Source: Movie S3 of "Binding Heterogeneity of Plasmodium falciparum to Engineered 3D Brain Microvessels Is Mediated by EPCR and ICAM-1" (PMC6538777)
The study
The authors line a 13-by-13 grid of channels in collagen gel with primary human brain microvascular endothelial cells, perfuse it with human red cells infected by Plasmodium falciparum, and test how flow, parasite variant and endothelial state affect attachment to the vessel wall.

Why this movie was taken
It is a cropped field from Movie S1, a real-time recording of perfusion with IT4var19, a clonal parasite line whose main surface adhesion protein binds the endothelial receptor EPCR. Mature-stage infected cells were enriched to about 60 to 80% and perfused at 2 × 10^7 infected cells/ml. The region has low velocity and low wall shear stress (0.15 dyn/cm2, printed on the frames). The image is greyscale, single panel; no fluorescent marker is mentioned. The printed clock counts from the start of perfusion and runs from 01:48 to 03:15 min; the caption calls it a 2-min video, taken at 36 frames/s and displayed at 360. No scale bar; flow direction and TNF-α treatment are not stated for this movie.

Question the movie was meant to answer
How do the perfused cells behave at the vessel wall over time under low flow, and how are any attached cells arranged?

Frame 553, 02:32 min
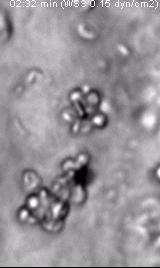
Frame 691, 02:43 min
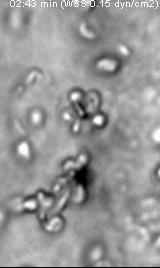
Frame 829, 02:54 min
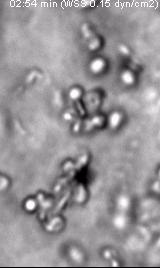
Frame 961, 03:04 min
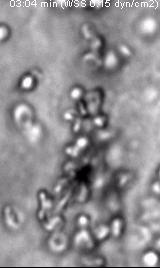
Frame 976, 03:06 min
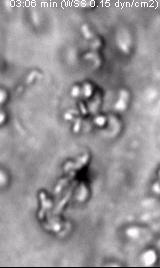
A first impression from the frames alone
Attached cells extend step by step in the wake of the upper cluster, giving a flow-aligned row. Seen: wall that is bare early holds a crescent-shaped cell from about 02:28, a partner from about 02:46 and a curved cell from about 03:02. The last comes off the upper cluster's flank before it stops. At the end, tail, core, upper cluster and wake group lie roughly along one line parallel to flow, with much of the wall to either side bare. Inference: held cells slow passing cells and hand them to wall just downstream, so sequestration could spread as streaks. A line of receptor-rich endothelium, a cell border or a ridge could give the same pattern.

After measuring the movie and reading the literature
Three cells stop behind a held clump
In one field, three blood cells from a malaria-infected preparation appeared to creep along cells already stuck to a vessel wall and then stuck just downstream, but they filled a gap in a line of already stuck cells, so the movie cannot tell shelter behind the clump from a sticky strip of wall.

The deciding tests could not be run: arrests per passing cell behind clumps versus matched bare wall, and a receptor stain of the same strip. What follows is a description of three cells in one field.

Infected-cell preparations flowing slowly over brain endothelium leave clumps on the wall. Does a clump help the next cells to stick behind it? Flow here runs up the image, so the wall above the upper clump is downstream. It is bare for about 470 frames. Three cells then stop there, at about frames 501, 731 and 935, and stay. Bare patches show only a slow creep, and drift is small.

Followed by eye, 3 of 3 pass the lower clump or its tip, then the right flank of the upper clump, and stop soon after leaving it. The first reader claimed this for the last cell only.

Several measurements speak against a row growing outward from the wake. The far site filled first and the near site last. The paper's Fig 2E outlines two cells already held above the gap on the same line, and the crop has a fixed dark object at its top edge from frame 1. Only about 3 of 8 lasting additions were in the wake; the rest joined the upstream tail or a group off the row. In sparse tracks 8 of 8 right-flank cells and 0 of 4 left-flank cells entered the wake, but the flow slants left, so geometry explains much of that. Steeper inward drift behind the clump and slower early movement there (2 tracks) are weak hints in favour.

Movie S1 is the same field seconds later, not a replicate. Other held cells there show no reliable alignment. Movie S2 was judged by eye only.

The paper reports clusters that start with a few cells and extend, and outlines this row; the passages read do not describe the route or order. The nearest opened paper reports tumour cells caught downstream of a held neutrophil. What is left as new is small: the path and gap-filling order of three cells. The likeliest account is delivery past held cells onto wall that was already adhesive, with a sticky strip alone close behind. Seen: arrests and paths. Untested: guidance, shelter and receptor density.

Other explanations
1) Pre-existing adhesive strip (receptor patch, cell border, ridge), cluster not causal, 30%. For: held cells on both sides of the gap before it filled; reversed order. Against: no stripe in early medians; the patch stayed bare about 470 frames. Not imaged.
2) Wake or hand-off alone, 8%. For: shared path. Against: order, upstream growth, slanted flow.
3) Cell-to-cell sticking alone, 9%. For: cells 2 and 3 stop next to earlier ones; a travelling group stops at f~985-993. Against: cell 1 stops apart from the cluster.
4) VWF strings, 5%. For: the endothelium is VWF positive (Fig 1G). Against: none resolved; untested.
5) More traffic in that lane, 2%. Against: early traffic at x64-112 is 8.3-8.9 versus up to 12.0 at left. In the last period it is the highest of those rows (13.1-13.8), but that is after two arrests and may include flicker over held cells. The measure mixes near-wall and out-of-focus cells.
6) Imaging artefact, <1%.

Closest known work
PMC3281875 (passages opened), nearest: moving tumour cells tend to be captured on the downstream side of an adherent neutrophil, linked to contact time and reduced drag. Same: stopping downstream of a held cell. Differs: capture by the held cell, not on wall some distance behind; other cell types.
PMC6538777 (source, passages and Fig 2 opened): the same row growing, no path or order.
PMC7066226 (passages opened): infected cells tend to cluster in small conglomerates on ICAM-1, P-selectin and CD9. No wake analysis in the passages read.
PMC6053440 (search abstract only): erythrocytes on VWF strings; a lead.
Leukocyte strings by secondary capture: from memory, not found open; a lead.
Left as new: only the path and gap-filling order of three cells in one field.

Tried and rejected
1) First S1 alignment test (275 spots, mostly texture) discarded; stricter thresholds were inconclusive. With the row included, 8-25 px gave p=0.001, 0.011, 0.16, so the signal comes largely from this row.
2) Short-window step detection: 719 events, mostly passing cells; the 40-kept-frame window recovered all three arrests, but its weaker peaks are not all arrests and some are losses.
3) Wake speed versus bare wall: too few tracks.
4) 8/8 versus 0/4 flank contrast: kept as description, rejected as evidence of guidance because the flow slants.
5) Whether the tracked wake visitors include the three arrested cells was not checked, so no arrest probability is given.

